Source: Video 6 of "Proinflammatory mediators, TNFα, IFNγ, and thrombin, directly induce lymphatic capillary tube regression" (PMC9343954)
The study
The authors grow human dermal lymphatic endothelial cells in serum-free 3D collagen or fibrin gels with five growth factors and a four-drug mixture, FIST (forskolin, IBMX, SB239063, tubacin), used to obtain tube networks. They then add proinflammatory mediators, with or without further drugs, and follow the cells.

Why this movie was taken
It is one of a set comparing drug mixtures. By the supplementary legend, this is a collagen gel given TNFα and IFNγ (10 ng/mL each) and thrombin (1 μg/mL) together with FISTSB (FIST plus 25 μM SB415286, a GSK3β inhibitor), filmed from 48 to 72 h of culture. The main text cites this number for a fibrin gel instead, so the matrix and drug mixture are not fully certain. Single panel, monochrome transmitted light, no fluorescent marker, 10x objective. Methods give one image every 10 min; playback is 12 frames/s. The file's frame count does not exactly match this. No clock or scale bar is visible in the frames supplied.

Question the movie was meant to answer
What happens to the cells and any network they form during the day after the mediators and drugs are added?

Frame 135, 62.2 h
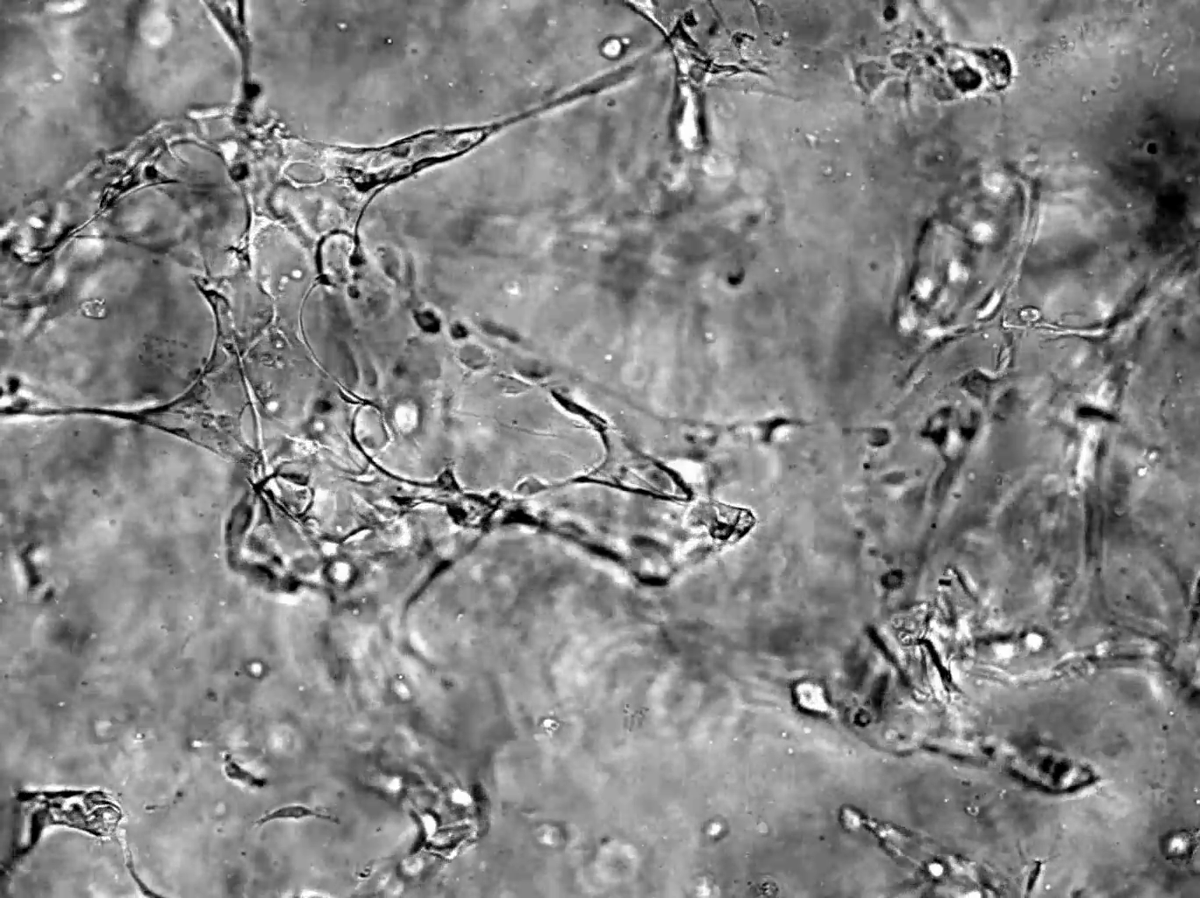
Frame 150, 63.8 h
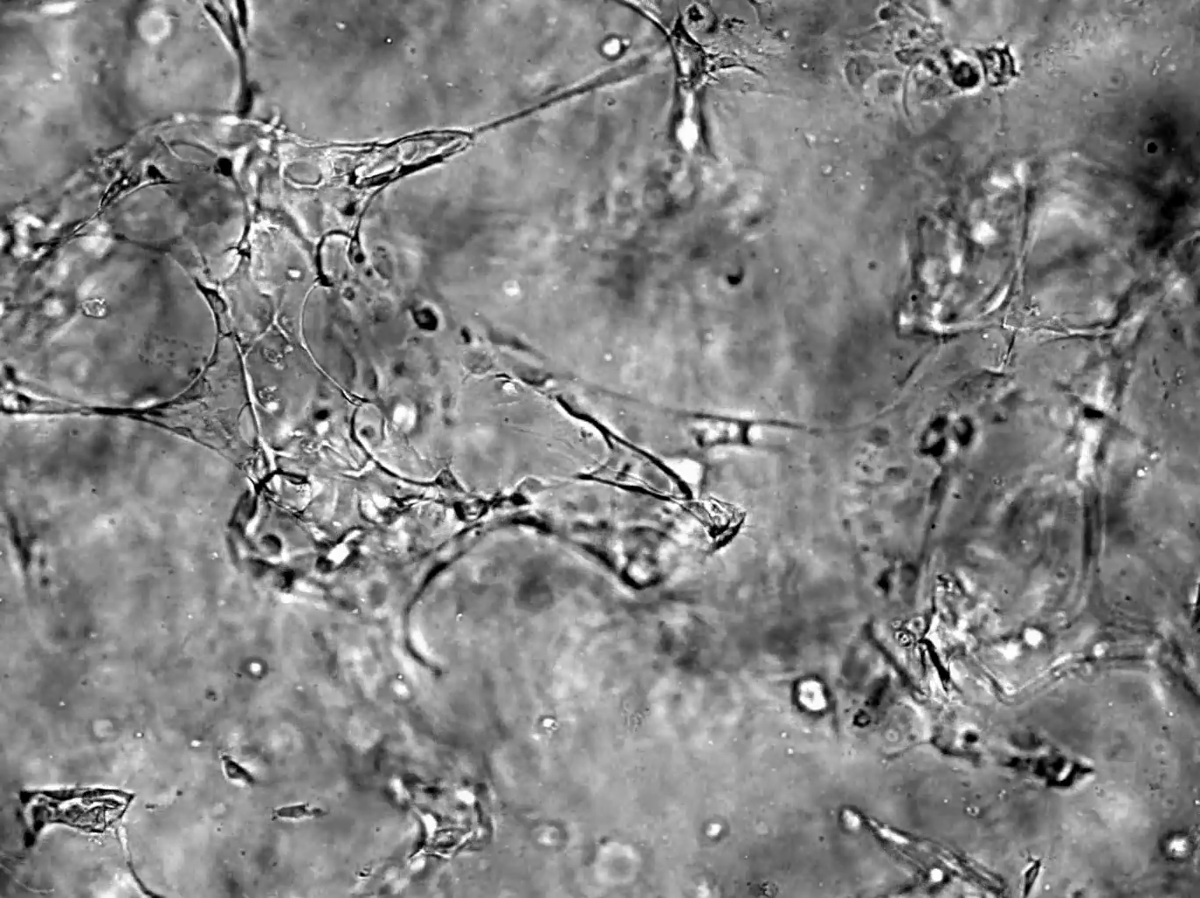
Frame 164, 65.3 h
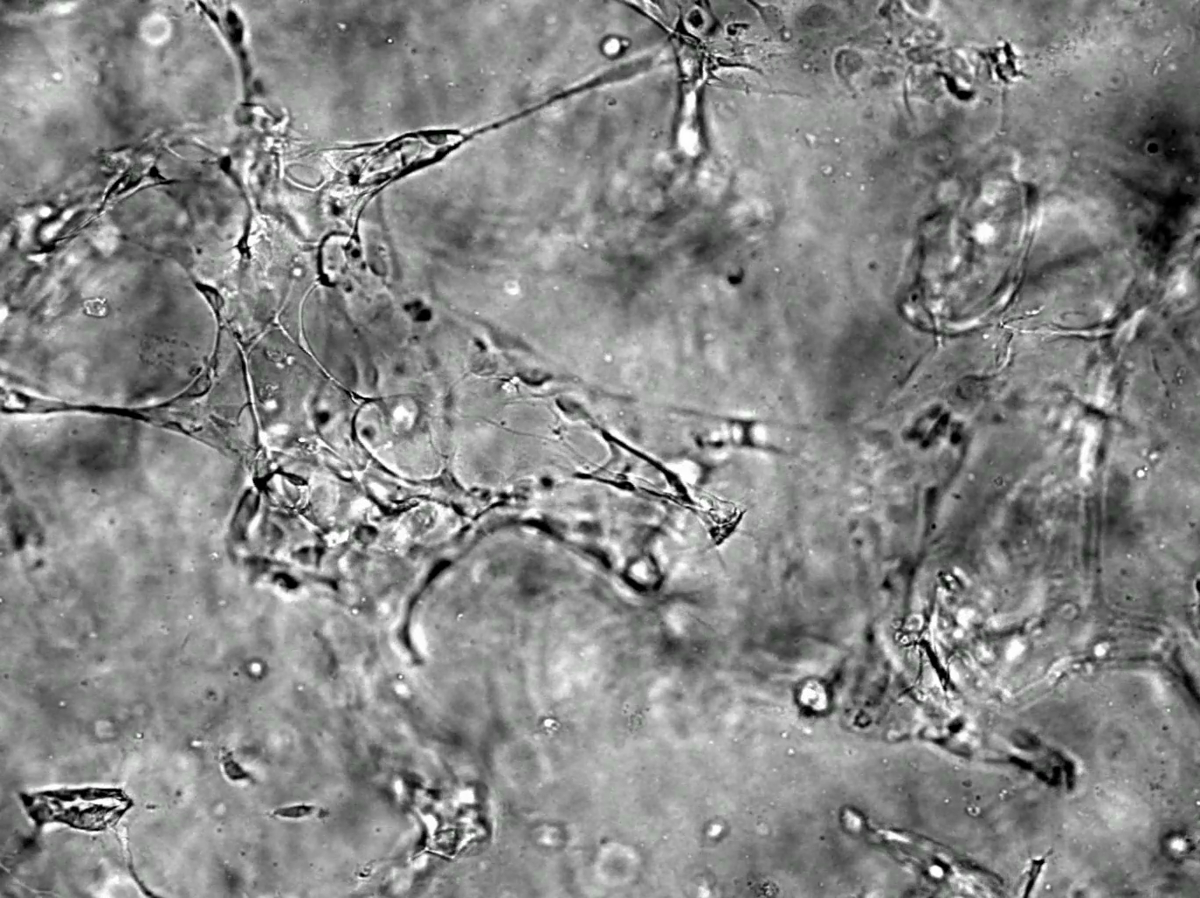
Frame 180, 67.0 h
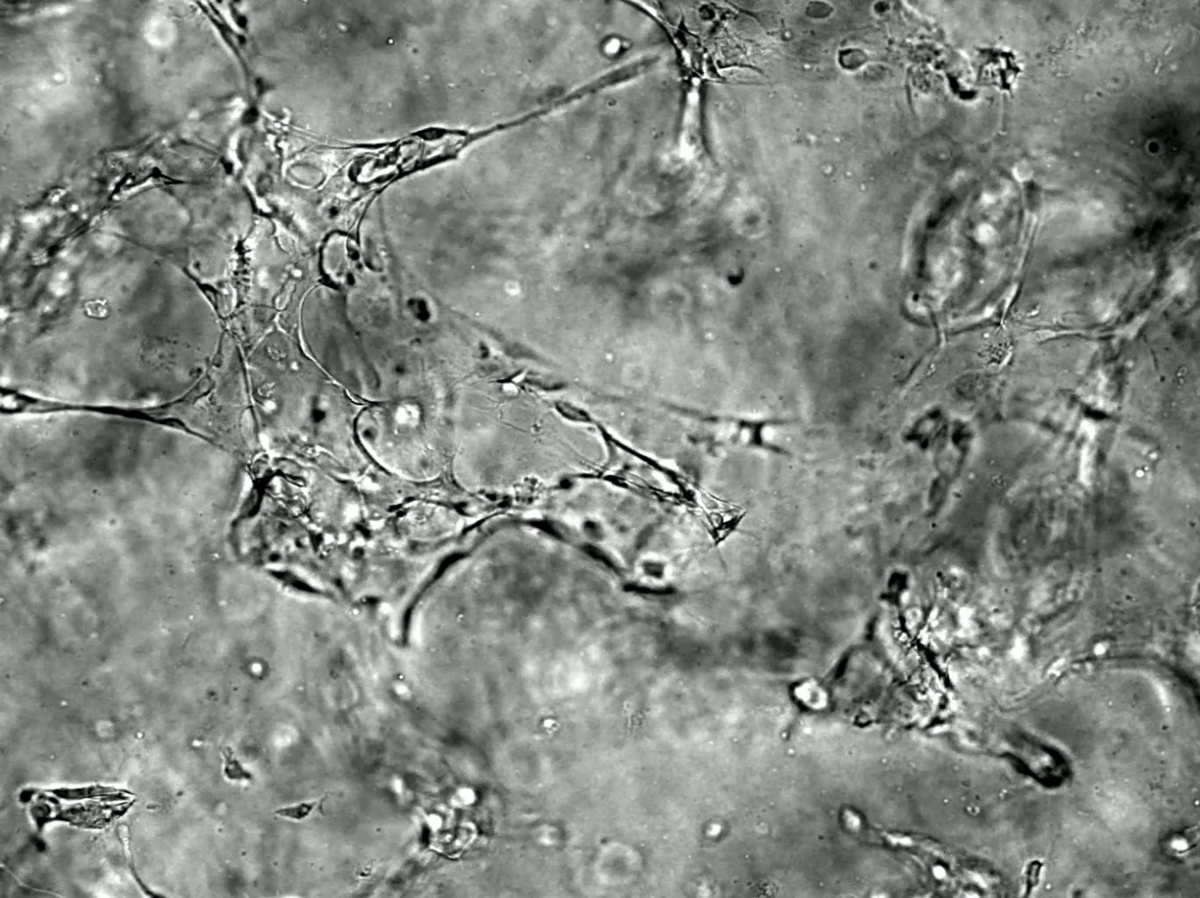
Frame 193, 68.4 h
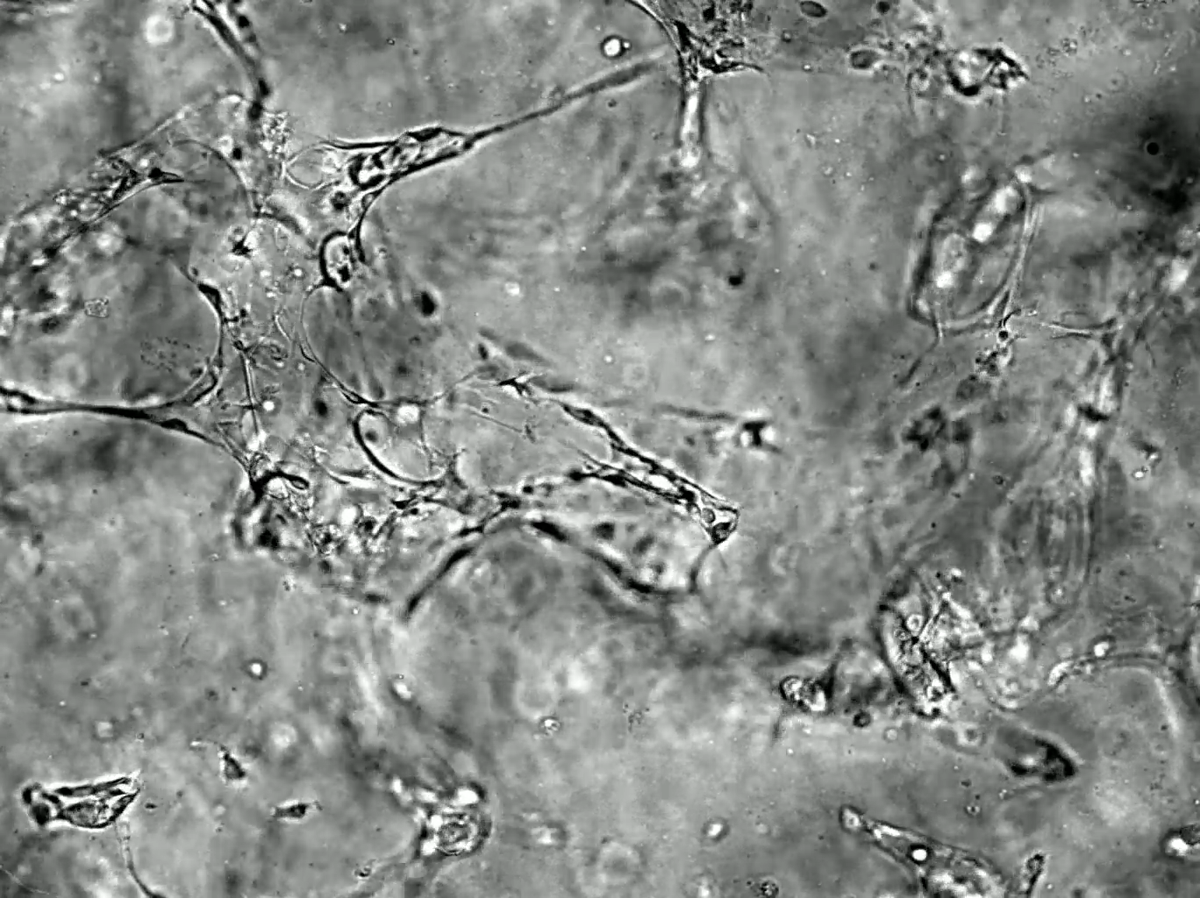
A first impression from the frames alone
A ring-shaped body at the arch's end lasts about four hours and is lost as the pocket-closing process appears there. Seen: from about 62.3-63.1 h a compact ring with a clear centre sits at the arch's right end. It is still present at 65-66.5 h and looks squarer at 67.0 h. It is no longer distinct by 67.1-67.9 h, when a thin process from the same place reaches the terminal cap. Inference: a rounded cell, or one holding a large vacuole, may have re-spread to supply the closing process. Rounding for division followed by spreading is another option. The notes describe the closure but not where its material came from.

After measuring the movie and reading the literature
Rounded vessel end opens before brief reconnection
In one spot of one movie, the loose end of a cultured lymphatic tube looks like a ring for two to three hours, opens and flattens, and about two and a half hours later meets a thin strand coming from the opposite side, in a join that lasts roughly two hours.

This is one event at one place. Whose membrane forms the closing edge cannot be decided from single-plane, unlabelled images, and my measurement of edge growth is equivocal.

A lymphatic endothelial network, challenged with inflammatory mediators and given a rescue drug mix, remodels for a day. The first reader saw a ring at the right end of a tube arch and suggested that a rounded or vacuole-bearing cell re-spread to close the nearby pocket.

The ring is real. By eye, the arch end was joined to the neighbouring cap at about 57-61 h. That link faded, and the end became an oval with a dark crescent below, then a closed ring, clear from about 64.0 to 65.8 h. A synthetic ring template finds it too. It did not last to 67 h: its right rim parted at 65.8 h and it was gone by 66.2-66.3 h. The 'squarer ring' at 67.0 h is a dark core in a bright halo, about 15 px to the right, above a flat dark edge. Arch and cap sharpness show no step, but movement of this body in depth remains possible.

Did it supply the closing process? At most the arch side. With a strict threshold the arch front moves from about x=664 to 672-692 and then 700. Against this, a looser threshold already reaches 695-713 before or as the ring opens, because a dark haze lay there, and the tip signal was weakest just after opening. The cap had a faint filament toward the arch while the ring was intact. The two sides met at 68.4 h, about 2.5 h after the ring opened, and the link was gone by about 70.7 h. Loss and closure are successive, not simultaneous.

A vacuole or lumen opening is a live alternative, as this system makes both. Division is less likely: no furrow was seen and a dark body lay at the same upper place before the ring, though it cannot be traced throughout.

The ring-to-inverted change occurred in 1 of 33-56 ring tracks here and in no confirmed track of four other movies. That says nothing about treatment.

Figures 5, 6 and 7 show endpoint rescue or a scheme, and the text read does not mention the event. Network gap closure, mitotic rounding and vacuole-based lumens are known. I regard it as ordinary local remodelling.

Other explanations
(1) Vacuole or small lumen that opens or collapses: about 20%. For: bright centre, sharp rim parting on one side; LEC vacuolation and lumens are reported in this system. Against: no dye; a dark core takes its place. Overlaps with the main reading.
(2) Movement of this body in depth, inverting its contrast, with a haze of out-of-focus material coming into focus as the edge: about 18%. For: contrast inverts; haze precedes the edge; single plane. Against: no arch or cap sharpness step; the rim parts on one side first.
(3) Mitotic rounding then spreading: about 10%. For: rounding, then two dark bodies near (655,570) and (645,541) from about f180. Against: a dark body lay at (640-646,537-542) at f120-f135, before the ring; no furrow seen; 2-3 h is long for mitosis (established knowledge). The upper body is not traceable through f147-f178, so it is not proven to be the same one.
(4) Splice or stabilisation artefact: under 2%.

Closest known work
Nearest opened: PMC12074657 (passages), time-lapse of endothelial networks on Matrigel in which lacunae merge and close as branches remodel. Same: local gap closing in a network. Differs: network statistics on Matrigel; in the passages read no rounded end is followed. What is left as new is only a single described sequence in LECs: end rounds, opens, brief two-sided link.
PMC4610218 (passages): zebrafish endothelial cells round up in mitosis and divide; a unicellular lumen can be displaced or collapse. Same: rounding within a vessel. Differs: labelled, in vivo, with cytokinesis.
PMC7307772 (passages): vacuoles fuse to form lumens in 3D culture. Same: could give a ring-shaped vacuole. Differs: lumen assembly, not regression or rescue.
PMC6557217 (abstract only): filopodia of approaching capillaries meet before anastomosis. Same: contact by thin processes. Differs: fixed CNS tissue.
PMC9343954 (opened): source, endpoint rescue.

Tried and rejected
Global focus change as cause: not supported. Same pattern in four other movies: no repeat with either template. Edge-front tracking: equivocal, depends on threshold. Automatic arch-cap continuity: failed its positive control, not used. First ring search gave no output, rerun as a check. Literature searches found no close match.

